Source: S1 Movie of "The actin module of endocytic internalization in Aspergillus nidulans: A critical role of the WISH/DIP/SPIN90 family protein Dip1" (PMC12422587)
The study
The authors tag F-actin reporters and endocytic proteins with fluorescent proteins, film them in living hyphae (the tubular cells of the fungus, which grow by extension at the tip), and test what happens when individual actin or endocytic genes are deleted or impaired.

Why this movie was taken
It is part of the basic description of the F-actin reporter. The hyphae express Lifeact-GFP (green), a short F-actin-binding peptide fused to GFP, so green reports F-actin plus any unbound reporter. No mutation or drug treatment is stated for this movie. The reporter is driven by the sucrose-inducible inuA promoter; the routine medium contained 0.05% glucose and 0.025% sucrose, chosen to tune its level because too much Lifeact can alter actin. Single panel, low-magnification field with many hyphae, labelled "Overal view of Lifeact-GFP hyphae". The printed clock is min:sec:msec and runs from 00:00:000 to 59:59:115; about 121 distinct frames, so roughly 30 s apart (inferred). No scale bar is visible.

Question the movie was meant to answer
Where is the Lifeact-GFP signal in the hyphae, how does its distribution change over an hour, and do hyphae expressing the reporter grow?

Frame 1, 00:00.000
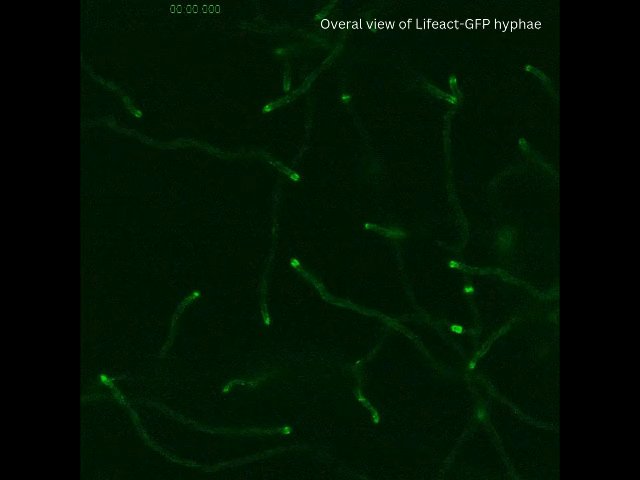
Each hypha of *Aspergillus nidulans* is a walled tube that extends only at its tip. In work on this and related fungi, formin-built actin cables carry secretory vesicles over the last stretch to the apex, where they supply membrane and wall-building enzymes. Just behind the apex, a collar of Arp2/3-built actin patches drives endocytosis, retrieving membrane proteins for recycling to the tip. Actin rings also form where septa divide the tube. Lifeact-GFP binds F-actin in all of these structures, so the movie can test where actin is concentrated, whether that pattern persists for an hour, and whether cells carrying the reporter still grow.

The hyphae are already strongly polarized: nearly every visible end is brightest in its last short stretch, while the shaft behind is dim. Several tips have a bright rim or paired flanks around a darker centre, as expected of a cortical subapical collar, though single patches are barely resolved. The weak shaft signal probably combines unbound reporter with sparse patches and cables. One lower hypha has a bright bar across its shaft behind the tip, possibly a septal actin ring. The compact bright spots without an obvious tube may be tips or septa of hyphae lying mostly out of focus. Polarized actin suggests active tips, but growth cannot be judged from one frame.

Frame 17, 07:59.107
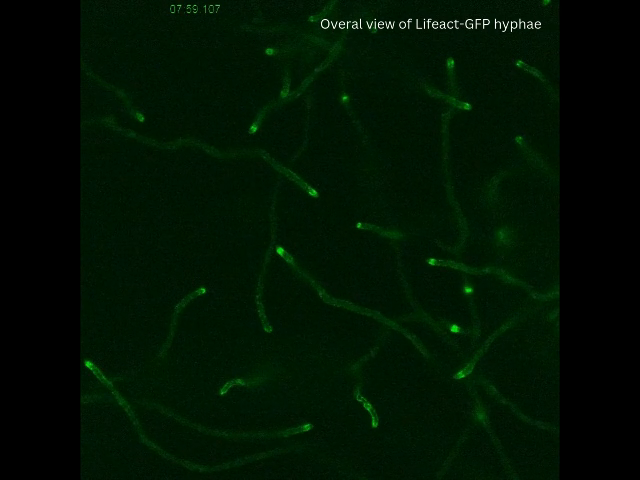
The hyphae are growing, and the actin collars advance with them. The fastest tips gain roughly two to three hyphal widths in eight minutes by steady extension, while others add one width or less. The older shafts keep their shape, as expected of apical growth. The collars leave no bright trail, so actin probably assembles near the advancing apex and disassembles behind it; in other work, individual endocytic patches last only seconds to tens of seconds. One slow hypha, extending beside a faster tip, loses its sharp apical cap and shows weaker, more spread-out signal, perhaps a looser collar or a focus change.

Several compact spots stay fixed while tips move, and faint tube continues past some, so I now favour septal rings. Two shrink from bars to smaller, rounder points, consistent with actomyosin rings closing as septum wall is laid down, though tilt could contribute. The bar I flagged in the lower hypha did not persist: its actin is now drawn out along the shaft, which weakens the septal reading there.

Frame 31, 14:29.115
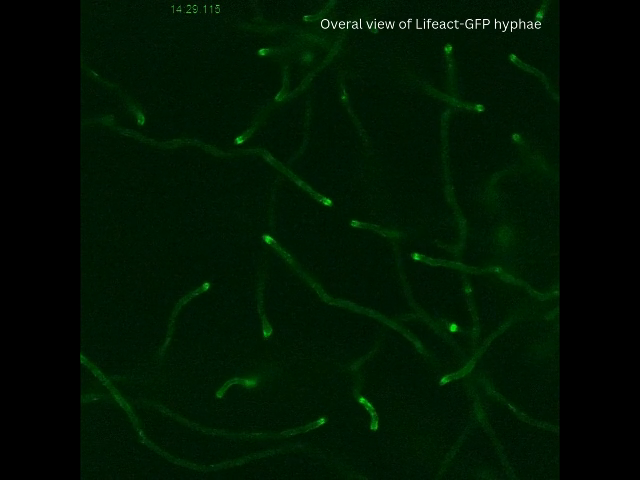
Tip growth continues at a similar pace: the faster hyphae add about two more widths in 6.5 minutes, each with paired bright flanks still just behind the apex. This persistence suggests continuous patch turnover, keeping endocytic actin in step with the moving tip. Not every tip keeps up. One downward-growing hypha near the centre scarcely lengthens while its end becomes bright and bulbous, perhaps because secretion is less focused or the tip is turning out of plane.

Two fixed spots support the septal reading. Each fades, one gradually to a fine point and the other mostly in the later minutes, while the tube remains visible on both sides. Contractile rings would probably disassemble this way once the septum has formed, although the wall itself is unlabelled. A third spot stays bright, so it may be at an earlier stage or be a tip seen end-on.

In the short lower hypha, the drawn-out actin has regathered into a bright zone behind the tip, reviving a septal ring as a possibility without proving it.

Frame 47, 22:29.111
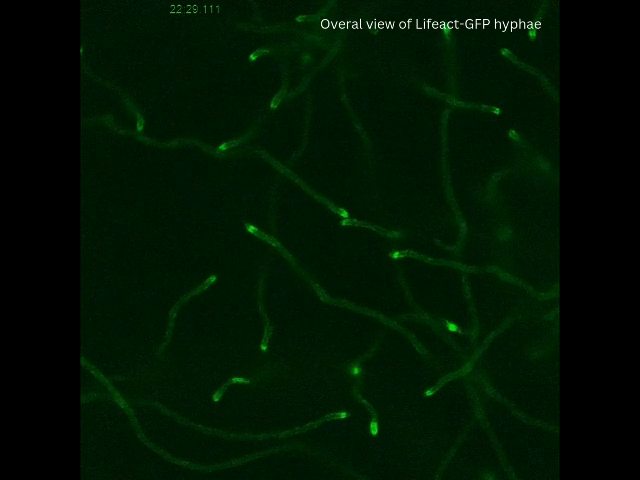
One stalled tip has repolarized. The bright, bulbous end near the centre gathers its actin onto one side, and a narrower apex grows out from there with a compact collar, leaving the swelling behind as a dim bulge. That supports the idea that secretion had temporarily lost focus and makes tilt alone less likely. Faster neighbours still gain two to three widths in eight minutes. Two approaching tips end almost touching, with no visible sign of fusion.

In the short lower hypha, the actin zone behind the tip shrinks to a spot and disappears, as a closing septal ring would. Meanwhile, a new spot appears at a bend farther back and persists, perhaps another septum or an emerging branch. The tip then brightens but barely advances, so more actin signal does not simply mean faster growth.

The persistent bright spot on the other side lengthens and now joins a short, dim projection, so I now favour a tip or young branch over a septum there.

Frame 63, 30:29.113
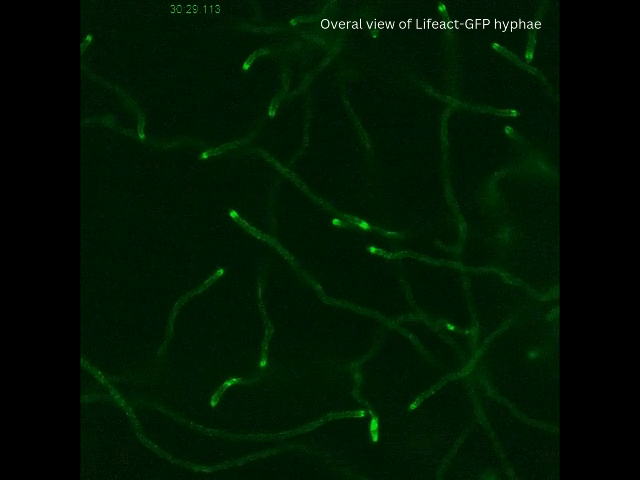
The two tips that met nearly head-on have grown past each other rather than fused. Each keeps its own actin cap, and the pair now lie overlapped, so the encounter dismantled neither polarity site. They may be at slightly different depths. Elsewhere the fastest tips again gain about three widths, while slower ones add about one, so growth has held steady for half an hour.

In the short lower hypha, the spot at the bend fades gradually until only continuous tube remains, and no branch emerges. That favours a septal ring that finished its work. At this hypha's apex, the bright actin zone lengthens backward and then begins to divide: the brightest part stays where it is, while a smaller cap moves on with the apex. The tip advances a little under a width, slightly faster than in the previous eight minutes but still at only about a quarter of the rate of the fastest tips. The fixed part is therefore probably not the growth collar; it may be a new ring or branch site, or a stretch of tube turned in depth.

The bright spot on the other side shrinks and dims without advancing, so my growing-branch reading weakens: it may be a stalled branch tip losing actin, or a septal ring after all.

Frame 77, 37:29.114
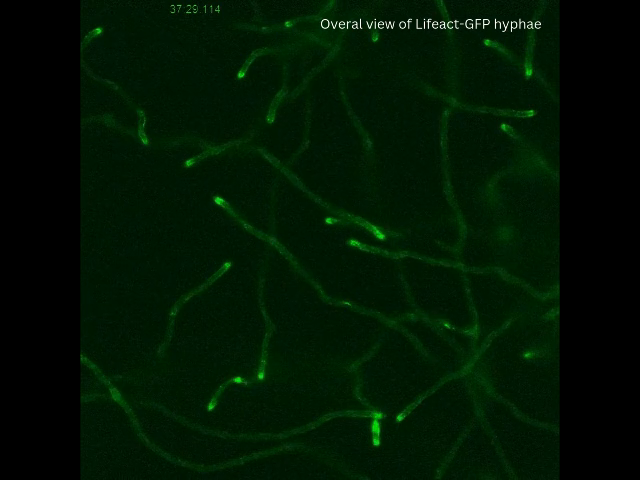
Older shafts now carry actin streaks that travel and condense while their tips keep extending. In the long central hypha, a streak appears at the bend, moves about three widths away from the tip in three minutes and shortens into a compact bright segment. Movies from the same study show elongated F-actin "worms" moving away from the tip, and in other *A. nidulans* work myosin II strings converge into contractile rings (PMC3281053). Either could explain this streak, since no ring is resolved yet. In the curved lower hypha, the actin gathered at the bend likewise condenses into one spot while its apex barely advances. A broad bright patch also appears in the lower-left shaft, either an early septum or a branch site, and a crossing hypha makes it harder to read.

Fast tips again gain two to three widths. The overlapped pair continues in opposite directions, one much faster than the other. Another tip reaches the short hypha's rear without visible fusion. In that hypha the bright focus stays fixed while a separate apical cap moves on about three-quarters of a width, so the focus is being left behind by growth. The former candidate branch keeps dimming and thins to a streak, still without clear outgrowth.

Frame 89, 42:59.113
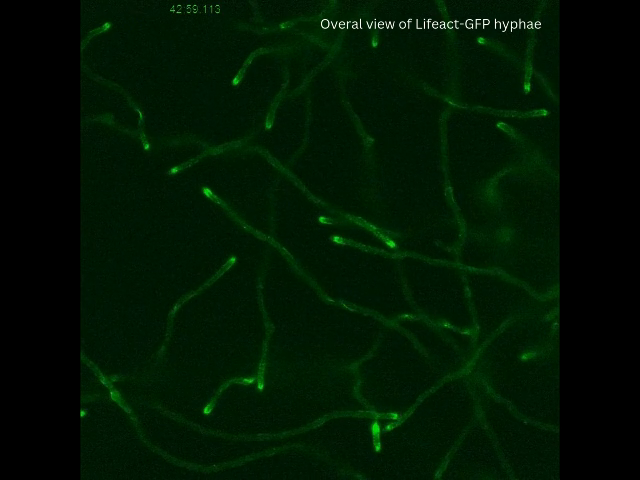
Actin behind the tips is mobile, and most of it moves away from the apex. In the curved lower hypha, the spot at the bend slides about two widths back along a shaft that was already faintly visible, to where the neighbouring downward-growing hypha crosses it, then draws out into strands. I keep the reading of an actin focus inside an existing tube rather than a new branch. The neighbour grows on past it, with no visible fusion.

In the long central hypha, the compact segment turns into a bar across the tube and fades; longer filaments then appear along the shaft in both directions. No stable ring follows, which weakens a septation reading there, although myosin II strings can start to coalesce, disperse and gather elsewhere in other *A. nidulans* work (PMC3281053). In a right-hand hypha, another streak shifts about two widths away from its tip, as the "worms" in the study's other Lifeact movies do. A similar bowed streak condenses behind the slow upper-left tip late in the interval.

The fastest tips add about two widths. One crosses the short hypha's rear and passes an oncoming tip, each keeping its own cap. The short hypha's brightest actin is the fixed focus well behind its tip, while the tip gains about three-quarters of a width, its fastest rate so far.

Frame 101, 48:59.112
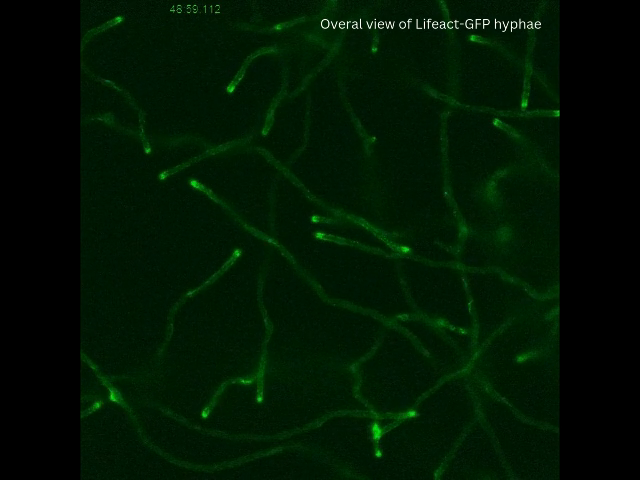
The actin in the shaft of the curved lower hypha stays close to where its neighbour crosses, but keeps changing form: paired strands, a streak, then a compact spot again, still bright at the end of the interval. This restlessness suits strings that have not settled into a ring, or "worm"-like bundles, better than a stable septum. The neighbour crosses undisturbed and extends nearly two more widths; no fusion is visible.

Elsewhere a tip reaches the short hypha from the side, next to the actin focus that was already fixed there, and their signals join in a broad, irregular bright patch. The short hypha's own tip keeps a small actin cap and advances less than a width. Actin may be accumulating at the contact, but simple overlap would look similar, and membrane fusion cannot be tested with this reporter.

In the long central hypha, one filament runs several widths farther from the tip within about two minutes and all then fade without leaving a ring, so travelling cables or strings fit better than septation there. Streaks also come and go in the upper-left and right-hand shafts, again drifting away from the tip in the right-hand hypha, while the fastest tips still gain two to three widths.

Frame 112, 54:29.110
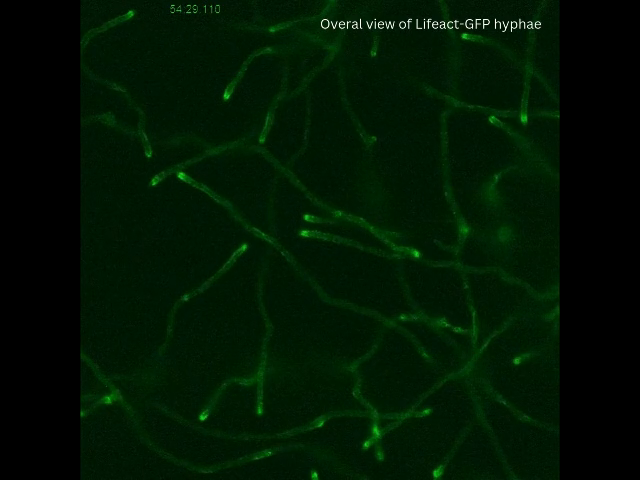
The contact beside the short hypha now reads as a crossing. The incoming tip emerges on the far side with its own actin cap and the joint bright patch separates, leaving the fixed focus that the short hypha already had before contact. Overlap therefore explains most of the signal I suggested might be actin accumulating at the contact. The short hypha's own tip slows again and barely advances.

Two long lower shafts build actin far behind their tips. In one, a streak appears along the tube around 51 to 52 minutes and condenses over about two minutes into a compact bright spot while its tip keeps extending. In the other, a longer streak is already present early in the interval, shifts along the tube by two to three widths and then shortens. Both could be actomyosin strings gathering for septation, but earlier streaks dispersed, so a persisting ring is needed.

At the lower left, another tip reaches the shaft carrying the broad patch just as that patch fades, without visible fusion. In the curved lower hypha, the actin near the crossing fades by about 53 minutes and leaves continuous tube, so it completed neither a ring nor a branch that I can see. The crossing neighbour and the faster tips add one to two widths.

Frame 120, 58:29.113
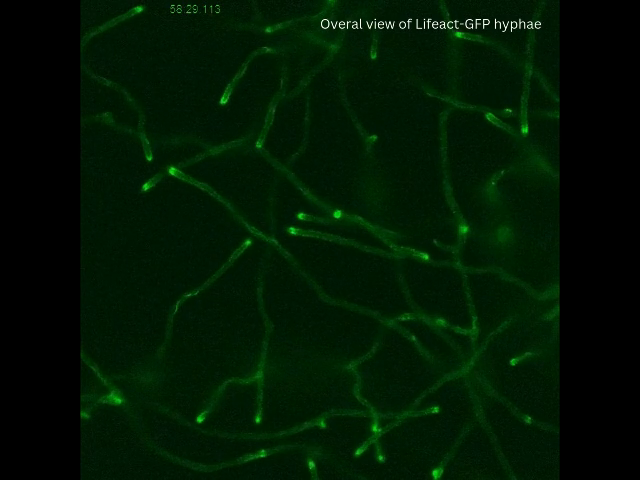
A new actin ring builds at a fixed site on the shaft of the faster hypha of the pair that met head-on earlier, about a dozen widths behind its tip. A faint spot becomes a small circle with a dark centre, about as wide as the hypha, by about 56 minutes, then brightens and fills in while the tube stays put. A septal ring in a hypha lying flat should look like a bar across it, so I favour a branch tip growing toward or away from the viewer, its collar seen end-on. A tilted septal ring remains possible.

In the second long lower shaft, the streak condenses into a spot that persists to the end of the interval, and a lower right-hand shaft does the same; both now fit septal assembly better than transient cables. At a bend of the shaft that carried a fading bar early on, a glow that had gathered there sharpens into a bright, round, fixed spot, either a septum or a branch site. The spot in the first lower shaft sits on one flank, so my septal reading there weakens; it may be an emerging branch.

At the lower left, the incoming tip advances over the shaft it met, still bright. The fastest tips gain one to two widths in four minutes with their caps intact, while the short hypha stays nearly stalled.

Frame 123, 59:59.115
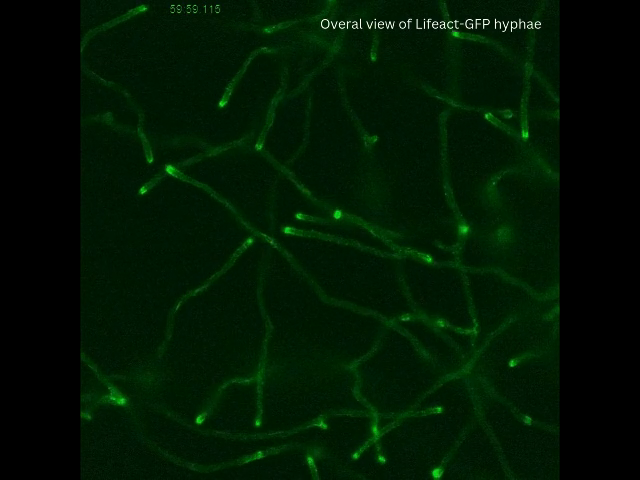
Growth and actin polarity both hold to the end of the hour. In these last 90 seconds the fastest tips gain up to about one hyphal width, and their caps and subapical flanks move with them. Hyphae carrying Lifeact-GFP therefore keep growing, although without a reporter-free control the movie cannot show that their rate is normal.

Actin behind the tips behaves in two ways. In the shaft that bends toward the long central hypha, the streak nearer the tip largely disperses and the other dims to a short segment, as transient cables or strings would. The concentrations in the second lower shaft and the lower right-hand shaft persist and look more like short bars or paired spots across the tube, which strengthens the septal-ring reading. The spot in the first lower shaft now sits on a small sideways bulge, favouring an emerging branch.

The compact ring on the faster hypha of the head-on pair stays bright and fixed with no visible outgrowth, so an end-on branch tip and a tilted septal ring remain unresolved. The round spot at the bend of the right-hand shaft also stays bright and fixed, and is equally open.

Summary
*A. nidulans* hyphae extend at the tip. In other work, actin cables support apical secretion and a subapical collar of actin patches retrieves membrane by endocytosis (PMC5880334). Lifeact-GFP here marks tip caps and paired flanks, and these travel with the advancing apices from 00:00 to 59:59. The fastest tips add just over twenty hyphal widths in the hour at a fairly steady pace, while the short lower hypha adds only five or six. Older shafts keep their shape, as apical growth predicts.

Polarity can falter and recover: a downward-growing tip swells by 14:29, repolarizes by 22:29 and then extends steadily. Tips cross neighbours with their caps intact (22:29–37:29, 43 and 54:29), and no encounter shows clear fusion or a lasting stall.

Behind the tips, two early bars shrink and fade as septal rings would. Elongated actin streaks travel along shafts, faintly from about 20 minutes and clearly after 35, mostly away from the tip. They resemble the F-actin "worms" in the study's other Lifeact movies. Some disperse; late in the movie two shafts hold probable septal rings, one spot ends on a side bulge, probably a branch, and two more fixed spots remain unidentified.

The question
The movie answers this partly. Location is clear at low magnification: the signal is concentrated at hyphal tips in every frame, with weaker shaft signal and occasional spots or streaks. Growth is also clear: comparing 00:00, 22:29, 37:29, 54:29 and 59:59 shows many reporter-expressing tips advancing, each with its actin cap, at about a third of a width per minute for the fastest. If hyphae are about 3 µm wide, that is near the 1 µm/min reported for this fungus (PMC5880334). Whether the rate is normal is still not answered, because there is no reporter-free control or scale bar, and high Lifeact levels can slow actin and distort hyphae (PMC4860496).

Changes over the hour are visible at the scale of caps, streaks and spots, including the drift of streaks. Turnover of single patches and cables is not, since 30-second sampling is too slow and patches are barely resolved. Septum and branch identities remain inferences.

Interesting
1. A bright actin zone near a tip need not be its growth collar. In the short hypha the zone stays fixed from about 30 minutes while a smaller cap moves on, and the tip extends somewhat faster than before, though at only a quarter to a third of the fastest rate. The focus may be a ring, a branch site or a tube turned in depth. Confidence is high that it is fixed, low on its identity. Z-stacks with an endocytic marker, a septal marker and a wall stain would test it.

2. Actin streaks travel and may have several outcomes. In several shafts they move away from the tip at roughly one to two widths per minute (35–50 minutes); at 52–60 minutes some condense into a probable septal ring or a spot that becomes a side bulge, while others disperse. Myosin II strings also disperse and regather before forming rings (PMC3281053). A shared precursor is speculative. Fast imaging with myosin II, formin and septin markers would separate worms from septal strings.

3. Hyphal contact hardly disturbs polarity. Tips that meet head-on, obliquely or at a shaft keep their caps and pass. They may simply cross at different depths. Confidence is high that they continue, low on whether they touch. Three-dimensional imaging, guided collisions in microchannels and two-colour cytoplasmic mixing would show this.

